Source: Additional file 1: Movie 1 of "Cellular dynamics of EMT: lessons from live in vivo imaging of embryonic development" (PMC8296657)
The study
The review discusses how time-lapse imaging of living fly, mouse, frog and zebrafish embryos informs the study of cell shape, adhesion and movement. It proposes Kupffer's vesicle (KV) in zebrafish as a model. KV is a transient organ, a ball of epithelial cells around a fluid-filled lumen, whose beating cilia help set the left-right body axis.

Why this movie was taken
It is the author's group's own recording of KV at a late stage, after its left-right function; the exact stage is not stated for the movie. The embryo is live transgenic Tg(sox17:GFP-CAAX), which puts membrane-targeted GFP in KV-lineage cells; no mutation or treatment is mentioned. Single panel, pseudo-coloured green on a white background, with darker green apparently meaning stronger signal. Other tissues are unlabelled. The printed clock is hrs:min, from 00:00 to 01:40, over 51 frames (about 2 min apart, inferred). Scale bar 20 µm. Microscope type, projection and embryo orientation are not stated for this movie.

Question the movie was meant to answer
What happens to the KV and to its individual cells, in shape, arrangement and position, over this late period?

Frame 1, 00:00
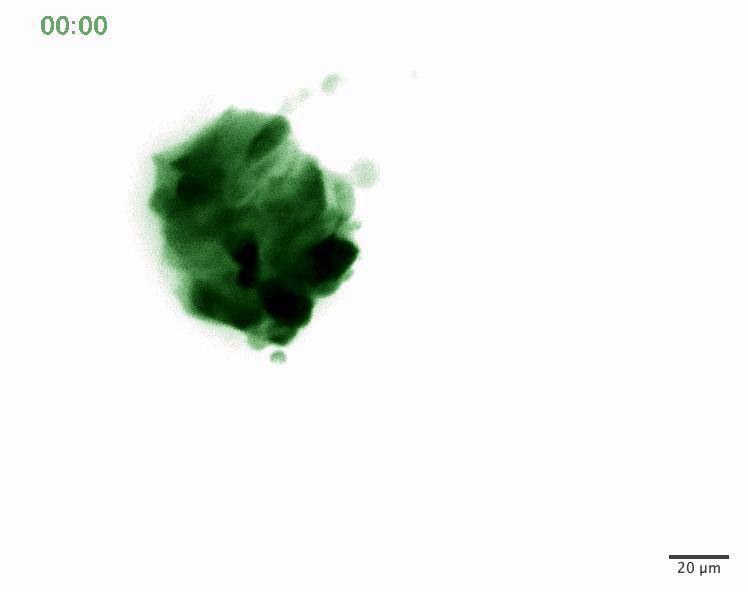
Kupffer's vesicle is a temporary epithelial organ at the tail end of the zebrafish embryo, built from descendants of the dorsal forerunner cells. From other work, its cells join through apical junctions, pump chloride so that water follows and inflates a lumen, and extend motile cilia that drive a leftward-biased flow. That flow sets asymmetric gene expression in the flanking mesoderm. With the job done, the organ is dismantled: in other embryos the lumen collapses first, then the cells undergo epithelial-mesenchymal transition, disperse and contribute to somite and notochord tissue (PMC12211557). This movie asks how individual cells carry out that exit. The sox17-driven membrane GFP outlines the lineage, but sox17 reporters can also label endoderm and a group of tailbud cells outside the vesicle (PMC9869157), so a labelled cell outside the cluster need not have come from it.

At the start the KV cells still hold together as one compact, rounded cluster about 70–80 µm across. No clear cavity shows among the overlapping cells, so the lumen may already have collapsed, though cells stacked above and below could hide it. The cells differ in GFP level, and a few strongly labelled ones bulge from one edge, perhaps loosening from neighbours. Small, faint rounded bodies lie just outside the cluster; they could be shed fragments, blebs or other sox17-expressing cells, and a single frame cannot decide.

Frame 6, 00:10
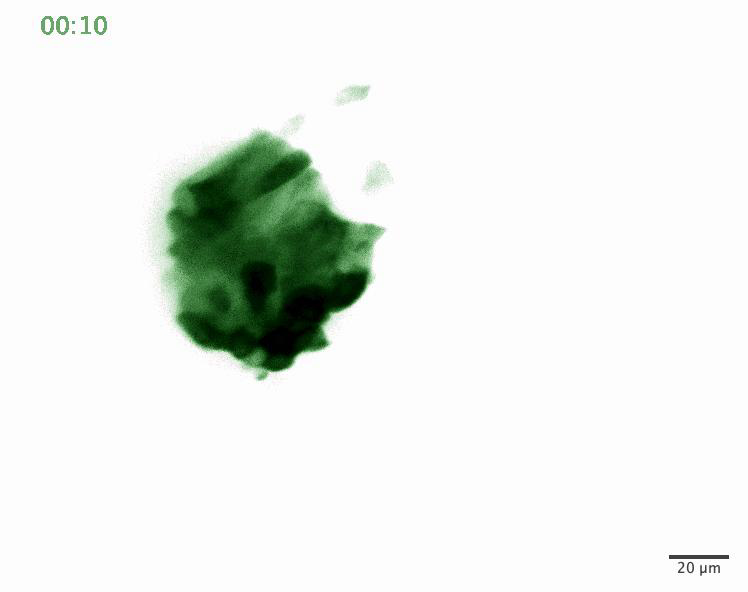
The KV cells are changing shape while staying together: this looks like remodelling inside a still-cohesive cluster, before any clear exit. The most strongly labelled cells at one margin go from rounded to elongated and irregular within about 4–6 minutes, and one near the opposite end stretches from an oval into a rod. Beside the bright cells, a weakly labelled cell spreads outward and ends in a pointed corner. Such shapes would fit actin-driven protrusion and shifting junctional tension, as expected if epithelial order is loosening, though neighbouring unlabelled tissue could also be squeezing or pulling them.

The cluster keeps its overall size and shifts by roughly 10 µm. Growth of the tail or drift of the embryo could carry it, so this is not yet evidence of migration.

The outlying bodies on the far side persist, and two turn from rounded to angular or elongated, which favours small living cells or cell extensions over inert debris. The small body nearest the bright cells now lies against the cluster.

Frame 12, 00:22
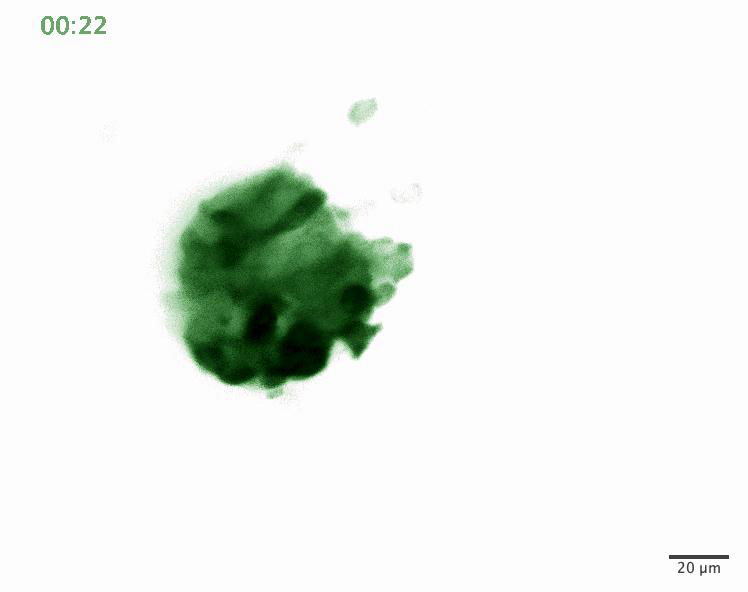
The KV cells along one margin are now loosening from each other as individuals, while the opposite margin stays smooth and rounded. Strongly labelled cells that formed a nearly continuous edge become separate lobes with clefts between them, so cell-cell contact there is probably weakening or being remodelled.

The cells take turns rather than advancing as a sheet: one extends a point by about 00:16–00:18 and then rounds back, while its neighbour pushes out, ending forked and joined to the cluster by a narrow neck. The weakly labelled cell widens its pointed corner into a broad, uneven front. This extension and retraction suggests active, actin-based protrusion more than passive squeezing, although pulling by unlabelled neighbours remains possible. No cell has clearly detached.

The farthest outlying body moves in the same direction as the cluster but only about 6 µm against the cluster's 10 µm. Shared tissue movement or drift therefore explains much of the shift, and the remainder could be the cluster moving past its surroundings or a difference in depth. A nearer body stretches into a thin strand, then fades, perhaps by leaving focus.

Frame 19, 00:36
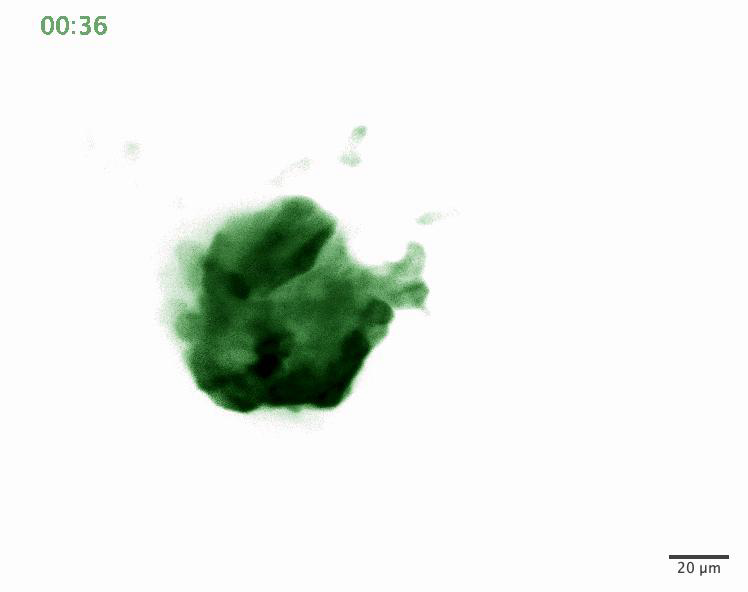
The KV cells are now protruding from a more restricted site: the brightly labelled margin has closed up again, while the weakly labelled extension beside it reaches further out. The forked bright cell draws back by about 00:28, its clefts fill in, and that edge becomes nearly straight, so the loosening there was reversible. Straightening could reflect renewed cortical tension, or pressing against unlabelled tissue.

The weakly labelled extension is probably more than one cell. At 00:26–00:28 a rounded unit about 10 µm across, with a GFP-rich outline around a paler centre, sits at its end beside a second, pointed unit. The two sides then spread into separate arms, about 20 µm beyond the cluster by 00:36 and still joined by a broad base. Cells extending between unlabelled neighbours would look like this, though those neighbours could also be pulling. A small, strongly labelled rounded lobe bulges beside the base from 00:34.

On the formerly smooth opposite margin, faint lobes appear, perhaps cells loosening there or deeper cells entering view. The farthest outlying body extends a tail toward the cluster, then thins into two faintly linked pieces while moving along with the cluster; that fits a deforming cell or process, possibly fragmenting.

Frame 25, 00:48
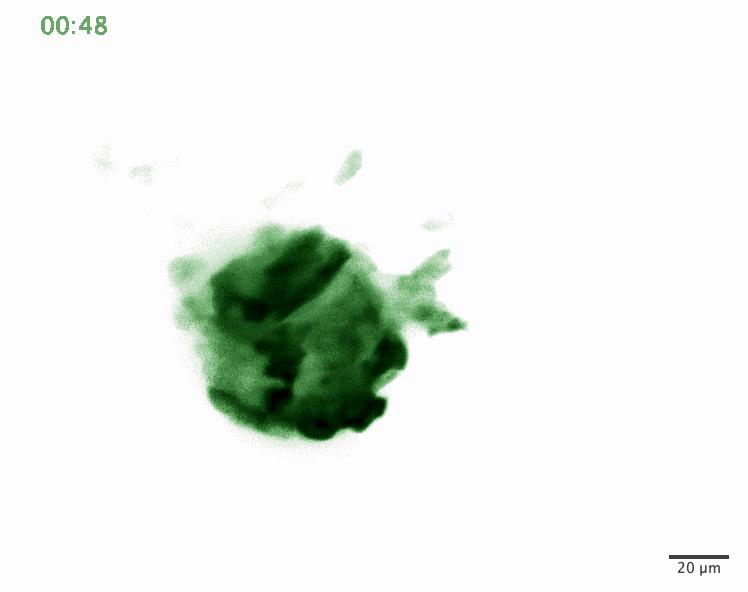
The KV cells are loosening again along the strongly labelled margin, so this edge appears to cycle between closing up and opening. A small notch at 00:38 deepens into a cleft by 00:42 and widens through 00:48. On one side of it, a cell rounds into a bulging lobe; on the other, the edge breaks into several knobs. Local weakening of adhesion plus cortical contraction would probably produce this, though every lobe stays attached.

The weakly labelled extension keeps its two arms and spreads them apart, and pale gaps between its units widen, as expected if it is a small group of cells. The end of one arm brightens and draws into a sharp tip, roughly 6 µm farther out after the cluster's own shift is allowed for. That fits a cell at the front extending a protrusion, though membrane leaving focus could also pale the base.

On the opposite margin, the faint lobes become distinct and rounded from 00:42, perhaps cells separating there; a focus change could contribute. The farthest outlying body becomes one oval again, so the earlier suggestion of fragmentation looks wrong.

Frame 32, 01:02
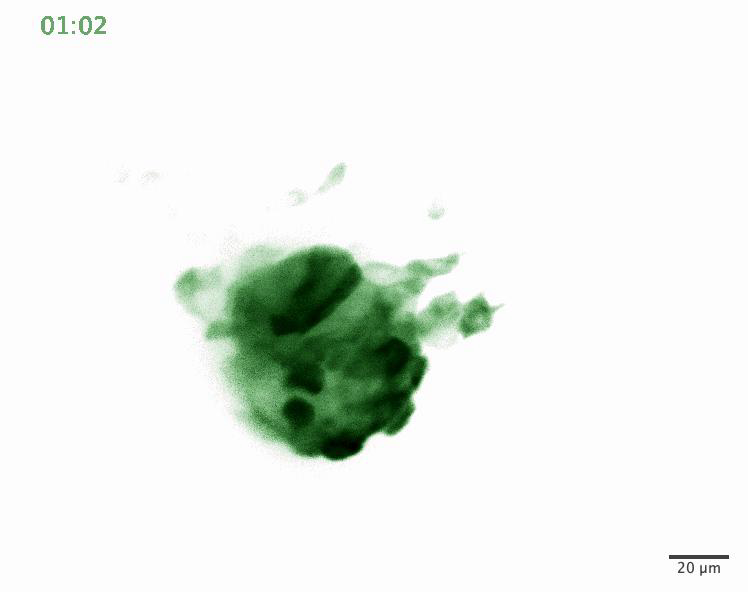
KV-lineage cells are now becoming distinct as individuals on two sides of the cluster. On the protruding side, the outermost cell first withdraws its sharp tip and rounds up by 00:54, and the lower arm resolves into a chain of rounded bodies by 00:56. By 01:00 the outermost, about 10 µm across, shows a GFP-rich outline around a paler centre, as expected of a whole cell with labelled membrane. It makes a short point at 00:58 that is gone at 01:00, then sends out a thin spike by 01:02, probably an actin-based protrusion, while still touching the body behind it. Its body advances only about 2 µm more than the cluster does. The other arm narrows into a strand.

On the opposite margin, the faint lobes merge into an arc, then a pointed body that lags as the cluster shifts, held by pale strands. That supports real separation there over a focus change. The farthest outlying body no longer travels with the cluster: it drifts slightly the other way, and the two part by about 12 µm. Stage drift alone would move both together, so the cluster is now moving relative to these cells, although rotation or a difference in depth could contribute.

The strongly labelled margin fills its cleft but stays scalloped. Inside the cluster, an irregular bright cell becomes a sphere; retraction, mitotic rounding or death could each explain this.

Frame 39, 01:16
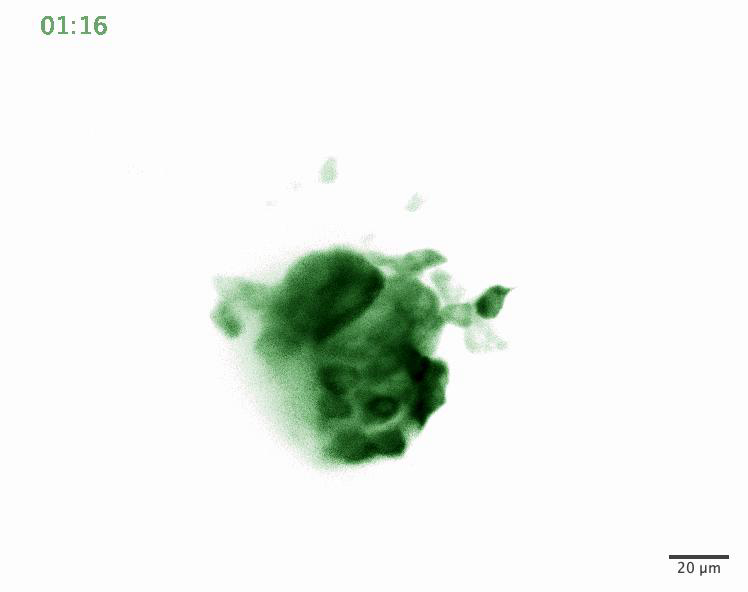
The KV cells are losing their compact packing, and the outermost one runs a full protrusion cycle. Its spike lengthens from 01:02 until its thick, club-shaped tip lies roughly 15 µm from the cell body at 01:08. It then shortens as the body condenses into a teardrop by 01:16, still linked to paler cells behind. Actin-driven extension followed by myosin contraction probably explains this. The cell gains little ground relative to the shifting cluster, so this looks like probing more than sustained migration. A pale, fan-shaped process also spreads beside it.

Within the cluster, the sphere flattens into a blocky cell without visible daughters or fragments, which makes mitosis or death less likely than temporary rounding. From 01:08, pale gaps outline it and its neighbours, suggesting weaker cohesion, while the opposite margin blurs to a haze; rotation or a focus shift could produce both. One neighbour shows a small ring by 01:16, possibly a vacuole or internalised membrane.

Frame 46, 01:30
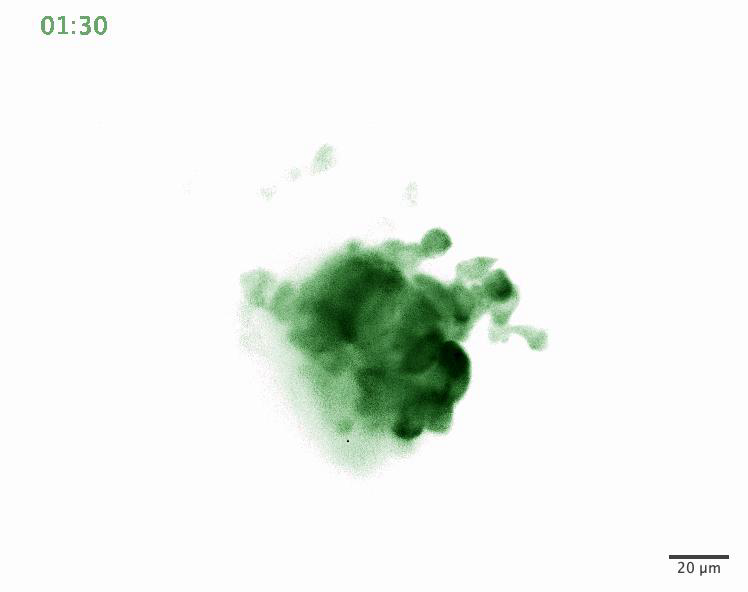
The outer KV cells keep extending and retracting without clearly leaving, each on its own schedule. The outermost one runs another protrusion cycle: its teardrop body stretches out a spike by 01:20, turns forked at 01:24, and rounds up by 01:28. It ends closer to the cluster, with a broader connection behind it, so the protrusion again produced no net escape. Renewed actin-driven extension followed by cortical contraction would fit, although the cluster's own shift also narrows the gap. The pale process beside it does gain ground, about 6 µm beyond the cluster's own movement, slimming into an arm with a knobbed end that reaches past that cell. Nearby, the flattened strand gathers into a bulb about 10 µm across on a pale neck, probably a cell body rounding up or moving along its process.

The strongly labelled margin changes from scalloped to smooth, then bulges into rounded lobes. Inside the cluster the small ring fades by about 01:20, so it was transient. The pale gap at the cluster's lower edge instead opens into a clear hole at 01:20–01:24. The pair of labelled lobes beyond it pinches apart and fades, and the hole closes by 01:28 as a new rounded lobe appears. Local cell separation and rearrangement would fit. However, the haze on the far side grows and total GFP signal drops by nearly a tenth, so cells rolling or sinking out of focus could explain part of this.

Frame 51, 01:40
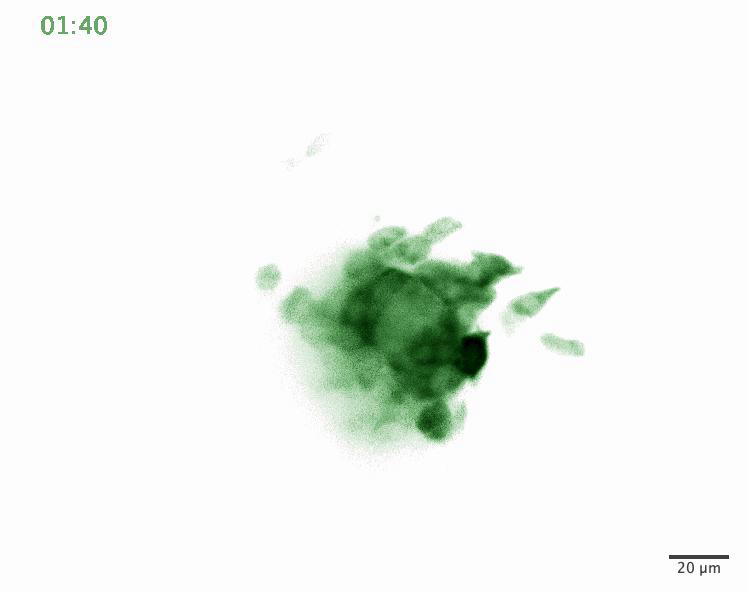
Some KV-lineage cells now appear to leave as individuals, the clearest separation so far. The stalk of the pale arm is lost between 01:30 and 01:32, freeing its knobbed end as a separate body. A second body, with a GFP-rich outline around a paler centre, parts from the cluster by 01:38. That arm was therefore probably cells rather than one process. By 01:40 both are spindle-shaped: the farther one is about 17 µm long and 16 µm from the nearest cluster edge, the nearer only about 4 µm away. The farther body advances 8 µm in 8 minutes while the cluster itself moves about 5 µm the same way, so only a few micrometres are its own gain. Loss of adhesion with a switch to mesenchymal migration would fit, though thin or out-of-focus tethers could remain. On the opposite, trailing margin, a rounded outlined cell about 10 µm across also separates, by only 3–4 µm.

Other cells stay attached. The outermost strongly labelled cell is drawn back against the cluster, then sharpens into another spike on a broad base, and the bulb stretches into a rod. The brightest cell contracts into a compact, angular block as a cleft opens toward its rounded neighbour.

Inside, a paler, rimmed area about 25 µm across becomes distinct, possibly a residual lumen or weakly labelled cells; its centre still carries most of the rim's signal, so it is not an empty hole in this view. Dismantling is therefore piecemeal, and still incomplete when the movie ends.

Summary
Kupffer's vesicle is built as an epithelium around a fluid-filled lumen. From other work, once its cilia have helped set left-right asymmetry, the lumen collapses and its cells undergo epithelial-mesenchymal transition, disperse and join somite and notochord tissue (PMC12211557). Here, sox17-lineage cells begin as a cohesive cluster about 70–80 µm across, with no clear cavity (00:00). Cells at the strongly labelled margin change shape by 00:10, separate into lobes by 00:22, close up by 00:36 and open again by 00:48, so contacts there loosen reversibly. Beside them, what first looked like one branching cell already shows more than one outlined unit at 00:26–00:28 and is clearly several cells by about 01:00. The outermost then extends and retracts repeatedly, probably by actin-driven protrusion and myosin contraction, and ends roughly 10 µm closer to the cluster centre. Two spindle-shaped bodies part from the cluster at about 01:32 and 01:38, and a rounded cell separates on the opposite side by 01:40. Most labelled cells remain together. The cluster travels roughly 55–60 µm. Until 00:48 the farthest outlying body mostly moves with it (29 against 39 µm), but afterward the cluster keeps advancing toward its protruding side while that body drifts back, opening a further 40–46 µm between them. Stage drift alone cannot explain that; movement of the cluster relative to its surroundings can, with rotation or depth as alternatives.

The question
The movie answers this partly. The organ changes from a compact cluster (00:00) to a looser, irregular one with separated bodies (01:40). Individual cells elongate, round up, protrude and retract on their own schedules (00:22, 00:48, 01:16), and a few apparently leave singly from two sides. This supports piecemeal dismantling over dispersal as a sheet. The cluster also shifts position relative to other labelled cells, in keeping with the tailward movement of the main cluster seen in other embryos (PMC12211557), although the tail's direction is not marked here. Final positions and fates stay unknown because neighbours are unlabelled and the movie stops before dismantling is complete. Overlapping cells, rotation, and possible unseen tethers limit claims about internal arrangement and true detachment. So does a fall of nearly a third in total signal after 00:48, with growing haze, which suggests cells leaving focus or bleaching. Lumen collapse is not shown, and the cause of exit is untested.

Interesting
First, the outermost cell protrudes at least three times (peaks near 01:08, 01:20 and 01:40), with a probable earlier point at about 00:42–00:50, without leaving. It may be probing for a path, held by residual adhesion, or turned back by neighbours: during gastrulation the precursors of these cells protrude into adjacent mesoderm and are repelled through Eph/ephrin signalling (PMC4958335). The cycles are fairly clear, their purpose is a guess. Imaging F-actin, myosin and cadherin together, then locally inhibiting contractility, adhesion or Eph signalling, would test this.

Second, the bodies that separate by 01:40 are paler than the strongly labelled cells still attached. They were already pale while attached and do not fade after parting, so a loss of reporter during exit is not supported. In a related sox17 reporter line, GFP outlasts sox17 mRNA, which is undetectable in the vesicle by the 8-somite stage (PMC9869157). Inherited differences in GFP, thickness or depth are likelier. They might also include labelled tailbud cells from outside the vesicle, which protrude and migrate as well (PMC9869157). Photoconverting single vesicle cells and following them in 3D would decide. It would also show whether the outlying bodies present at 00:00 are earlier leavers, tailbud cells or endoderm.

Third, a rimmed, paler area about 25 µm across is distinct at 01:40. A persisting lumen would mean cells can exit before it closes, but weakly labelled cells or rotation could explain it. Confidence is low. Apical markers and a lumen dye would decide.

